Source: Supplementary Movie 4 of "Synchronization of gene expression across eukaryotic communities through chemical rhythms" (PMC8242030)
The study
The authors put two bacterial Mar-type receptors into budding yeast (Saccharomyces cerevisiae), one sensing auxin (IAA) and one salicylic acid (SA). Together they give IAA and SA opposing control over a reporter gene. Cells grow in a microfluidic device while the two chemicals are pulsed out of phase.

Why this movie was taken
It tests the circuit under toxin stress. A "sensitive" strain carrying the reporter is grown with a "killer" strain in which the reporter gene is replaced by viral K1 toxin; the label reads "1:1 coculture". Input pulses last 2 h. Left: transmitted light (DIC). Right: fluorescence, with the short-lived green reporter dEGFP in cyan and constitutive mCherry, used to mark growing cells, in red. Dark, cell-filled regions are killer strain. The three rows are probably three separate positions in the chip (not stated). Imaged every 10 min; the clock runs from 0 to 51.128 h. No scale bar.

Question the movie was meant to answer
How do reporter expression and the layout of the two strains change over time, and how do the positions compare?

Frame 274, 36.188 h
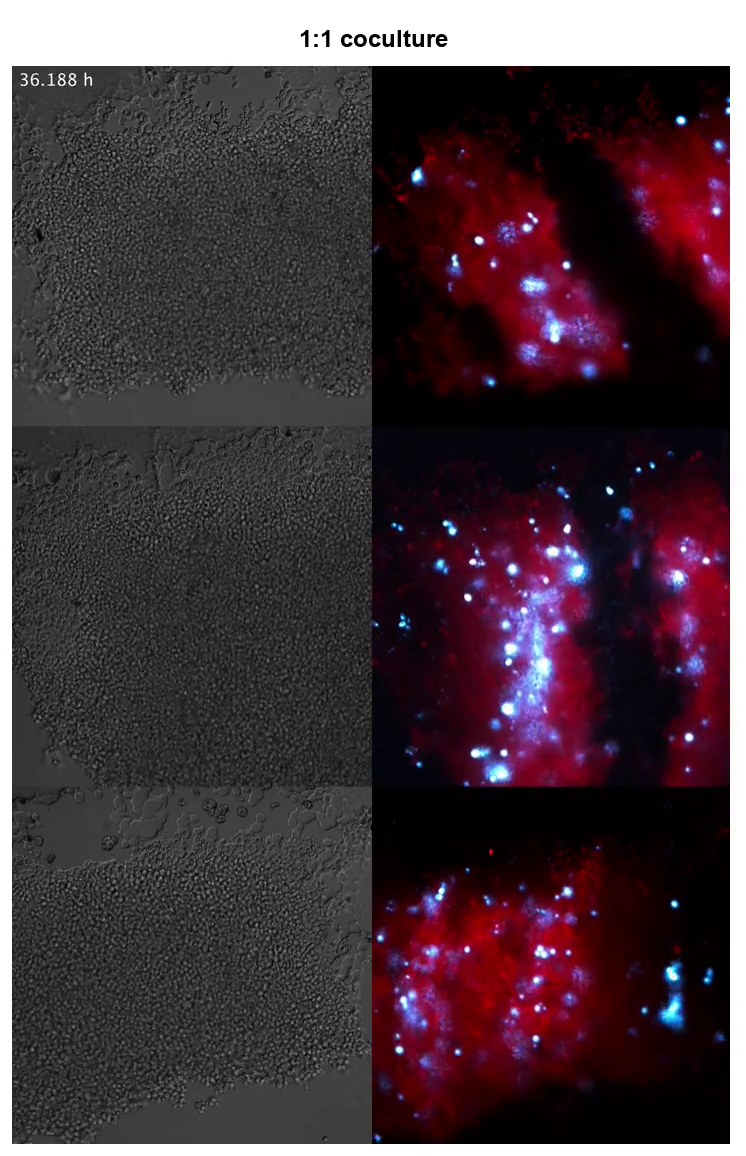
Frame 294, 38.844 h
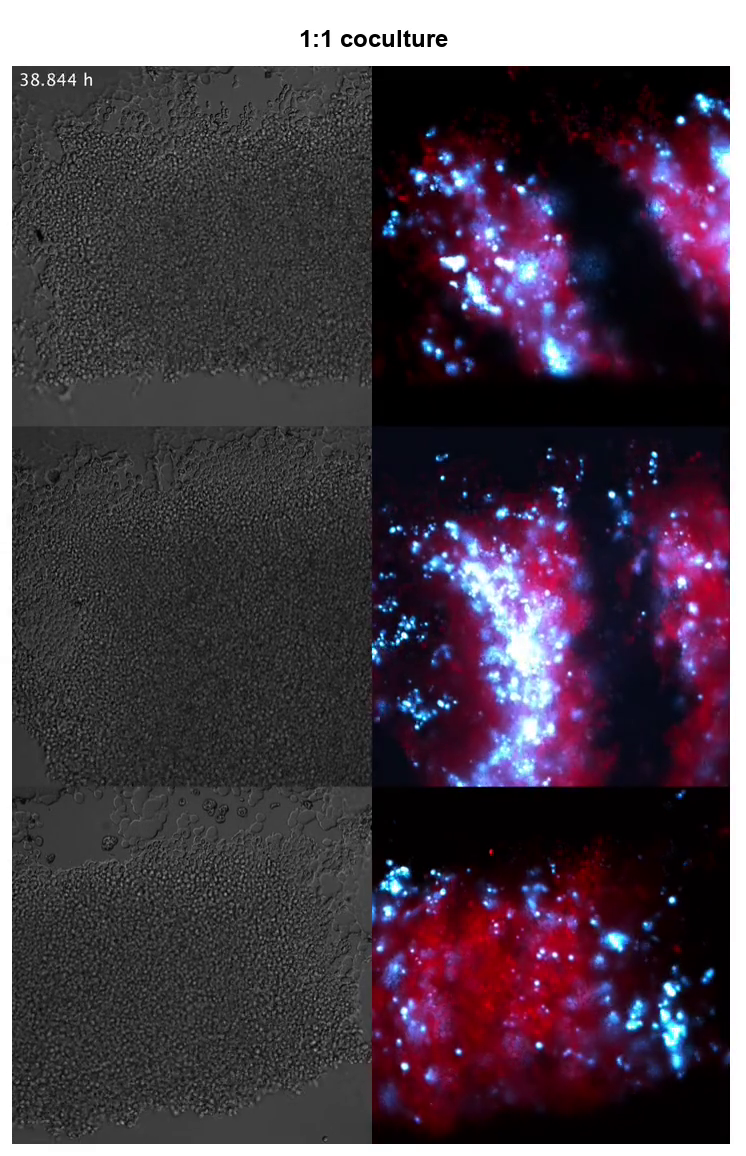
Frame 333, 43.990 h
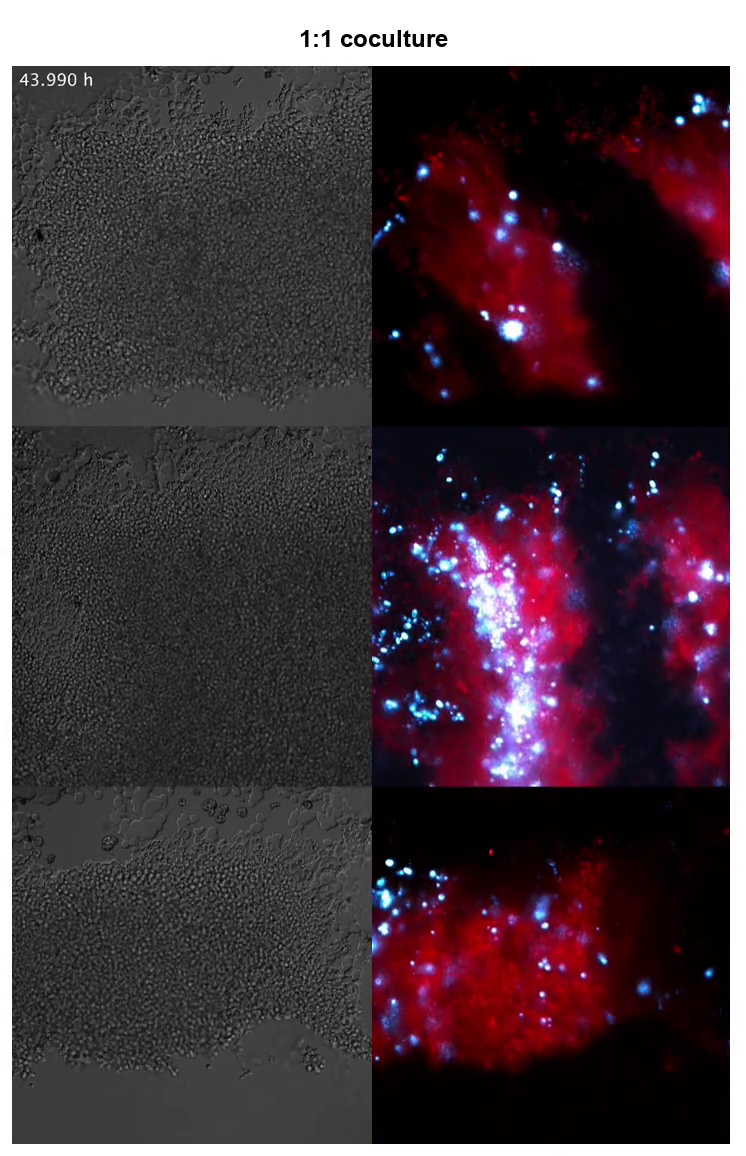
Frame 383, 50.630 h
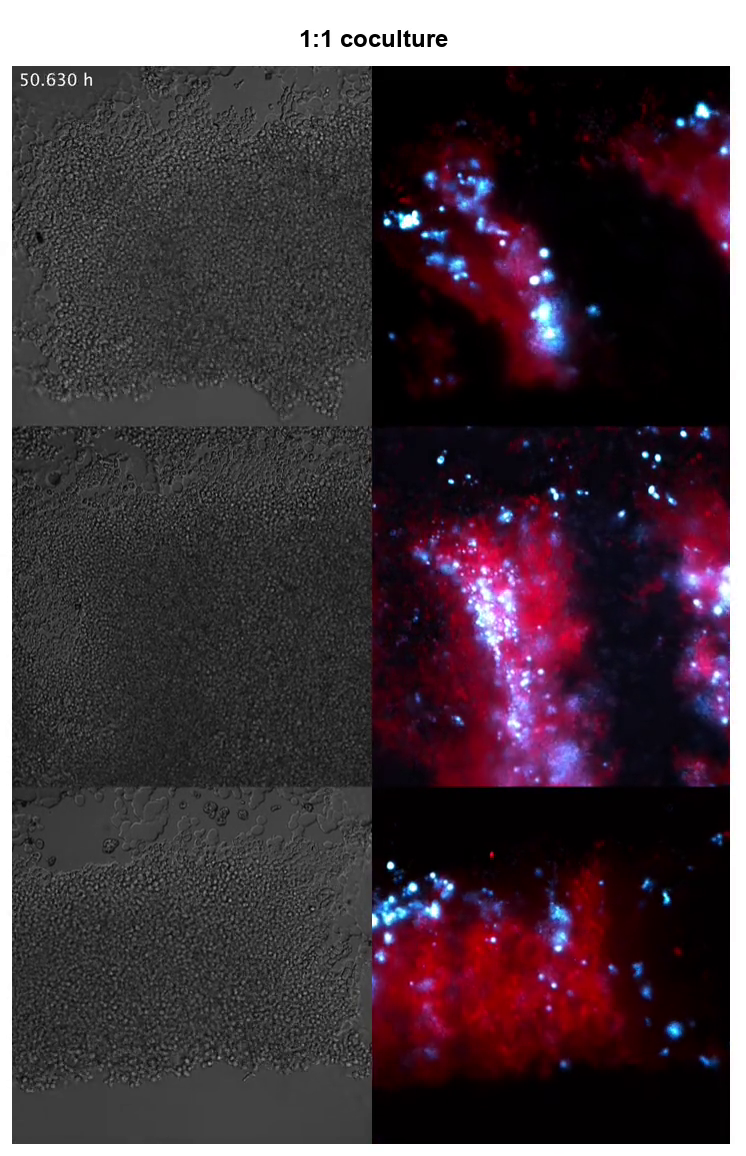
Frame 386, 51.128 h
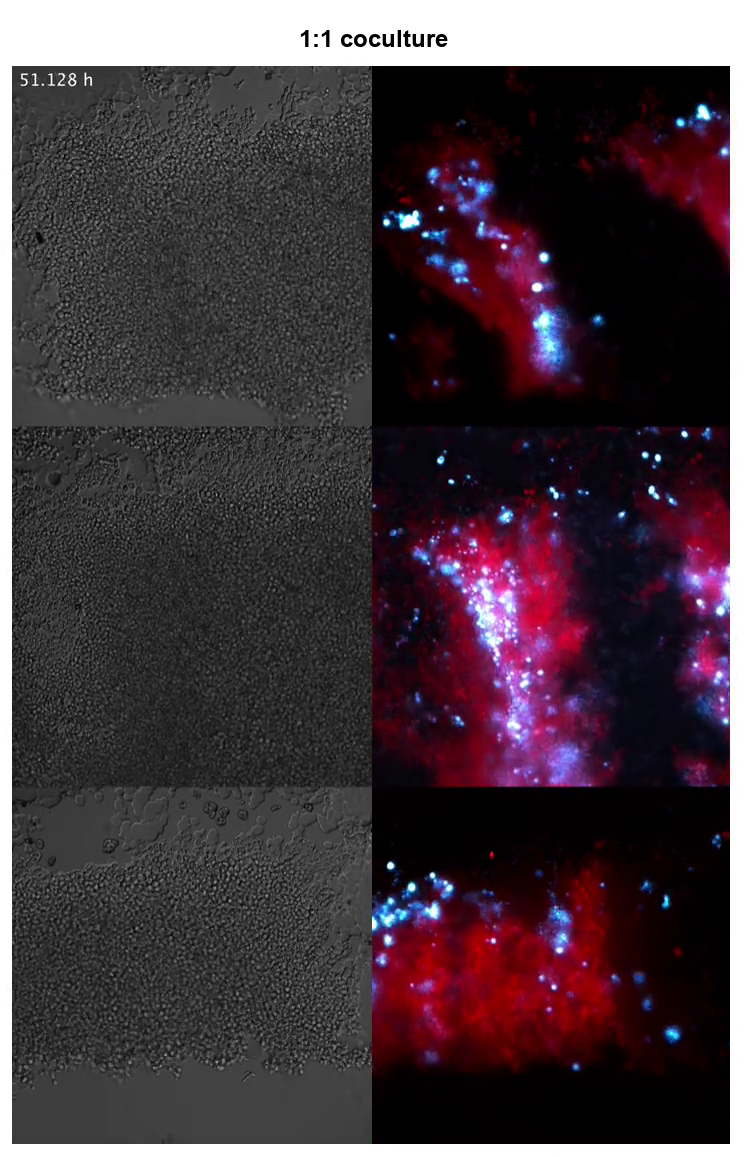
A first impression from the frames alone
Two sensitive domains in one colony end in near-opposite circuit phases. Seen: the streak reaches its dEGFP trough near 48 h and relights strongly by 50.6 h. The domain across the wedge troughs near 45.7 h, peaks near 49 h and is fading at the end, close to the top and bottom colonies. Unexplained: cells beside and beyond the wedge also nearly stopped moving, so stalling alone does not explain why only the streak lags by about 2-3 h. Inference: a local inducer transport barrier, a local metabolic state, or slower reporter shutdown in the streak. If killers follow the same promoter, jammed patches could make toxin out of phase with one another.

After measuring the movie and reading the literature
Half a stalled yeast colony falls behind
In the last cycle of one of three filmed yeast colonies, the left half switched its reporter gene off and on again about two to three hours later than the right edge and the other two colonies, around the time the view filled with cells and the left half stopped moving; the cause was not tested, and late arrival of the chemical signals is one likely reason.

The movie follows yeast colonies whose reporter gene is driven by alternating auxin and salicylate. The first reader saw two parts of the middle colony end in different phases. That is there, in one of three colonies and one cycle, but the description needs correction. The cause cannot be tested: there is no input dye, no second filled and stalled trap, and no raw data. The nearest test, three field-filling killer-free traps in Movie 2, went against filling alone as the cause: none split, though none stalled either.

In earlier cycles the two domains bottom out together, and they share a peak at 41.2 h. Then the streak bottoms out at 48.1 h, and the domain across the killer wedge at about 45.5 h, close to the top and bottom colonies. At least three quarters of 105 streak spots troughed at 47.8 h or later, and of 61 right spots at 46.5 h or earlier. Those spots were chosen when bright, which favours the result, but unselected maps agree.

The gap is about 0.3 of a cycle, not near-opposite, and the left half lags, not just the streak. The streak's shutdown is no slower than before; it comes later, 4.1 h after the peak where earlier it came within 1.1 h. That timing measure is noisier in other regions. Half-fall times give a smaller lag and show a slight one earlier. Display-ratio peaks in the streak ran early in three earlier cycles, probably through clipping.

The last visible gap in the middle field closes at about 41.5 h, and flow in the streak falls to nearly zero by 46 h while the right creeps on. My preferred reading, about 50%, is that the left half lost timely access to the changing medium. Against it: the field was nearly full and slowing well before, simple diffusion should take minutes (using a value in PMC6624017), and the core falls on time yet rises late. Rises in the streak, left and core were weaker than before, which suits the main rival, a starved, compressed or toxin-stressed left half, about 33%. Both may act.

The paper measures phase between colonies, not within one; Fig. 5 shows colony-level traces. Expression zones in packed yeast are known from PMC6624017; what is left is a single timing split in a forced circuit. It is mainly a caution about averaging crowded traps. Out-of-step toxin release is untested.

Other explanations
- Changed metabolic or stress state in the stalled half (starvation, pressure, toxin): about 33%. For: stall and lag arise together; rises are late and weak in streak, left and core. Against: streak maximum fall rate unchanged. May act jointly with late delivery. Untested.
- Imaging effects (display clipping, haze, small z changes): about 8%. They can shift half-fall and ratio-peak times in the streak but do not easily explain the trough lag in the nearly unsaturated left region.
- Slower shutdown or loss of dilution alone: about 5%. Against: same maximum fall rate, later onset in the streak.
- Clonal difference (such as plasmid copy number): about 4%. Against: dim cells outside the streak lag too; troughs agreed in earlier cycles.
- Immobility alone: unlikely. Left cells were already nearly still at 30-40 h (0.02-0.11 px/frame) and in phase. The bottom colony is a weaker control: slow, but still moving about five times more than the middle at 48 h (2.0 vs 0.4 per mille).

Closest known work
Nearest opened: PMC6624017 (passages). Same: packed yeast in microfluidic chambers form position-dependent expression zones, with fairly sharp transitions. Differs: nutrient landscapes from metabolism, not timing of an externally forced circuit. Left as new: a within-colony timing split in a chemically forced circuit, seen once.
- PMC8242030 (source; opened): same movie; reports only inter-colony phase drift.
- PMC9711524 (passages opened): same receptors and trap size; synchrony between communities only in passages read.
- PMC11809470 (abstract only): confined yeast slow growth under pressure; bears on the stress rival.
- PMC9093743 (abstract only): gradients shape drug response in bacterial colonies.

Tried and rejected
- Saturation as cause of the trough gap: not supported, though it does distort ratio peaks and half-falls.
- Cells drifting into the streak: not supported, moderate evidence.
- Pre-existing trough difference: absent; small half-fall lag present.
- Field filling alone: against, 0 of 3 full Movie 2 traps split.
- Immobility alone: unlikely.
- A check first script crashed; a check Movie 2 flow returned zeros from duplicate frames and was replaced by; Movie 3 lag analysis discarded as ambiguous.

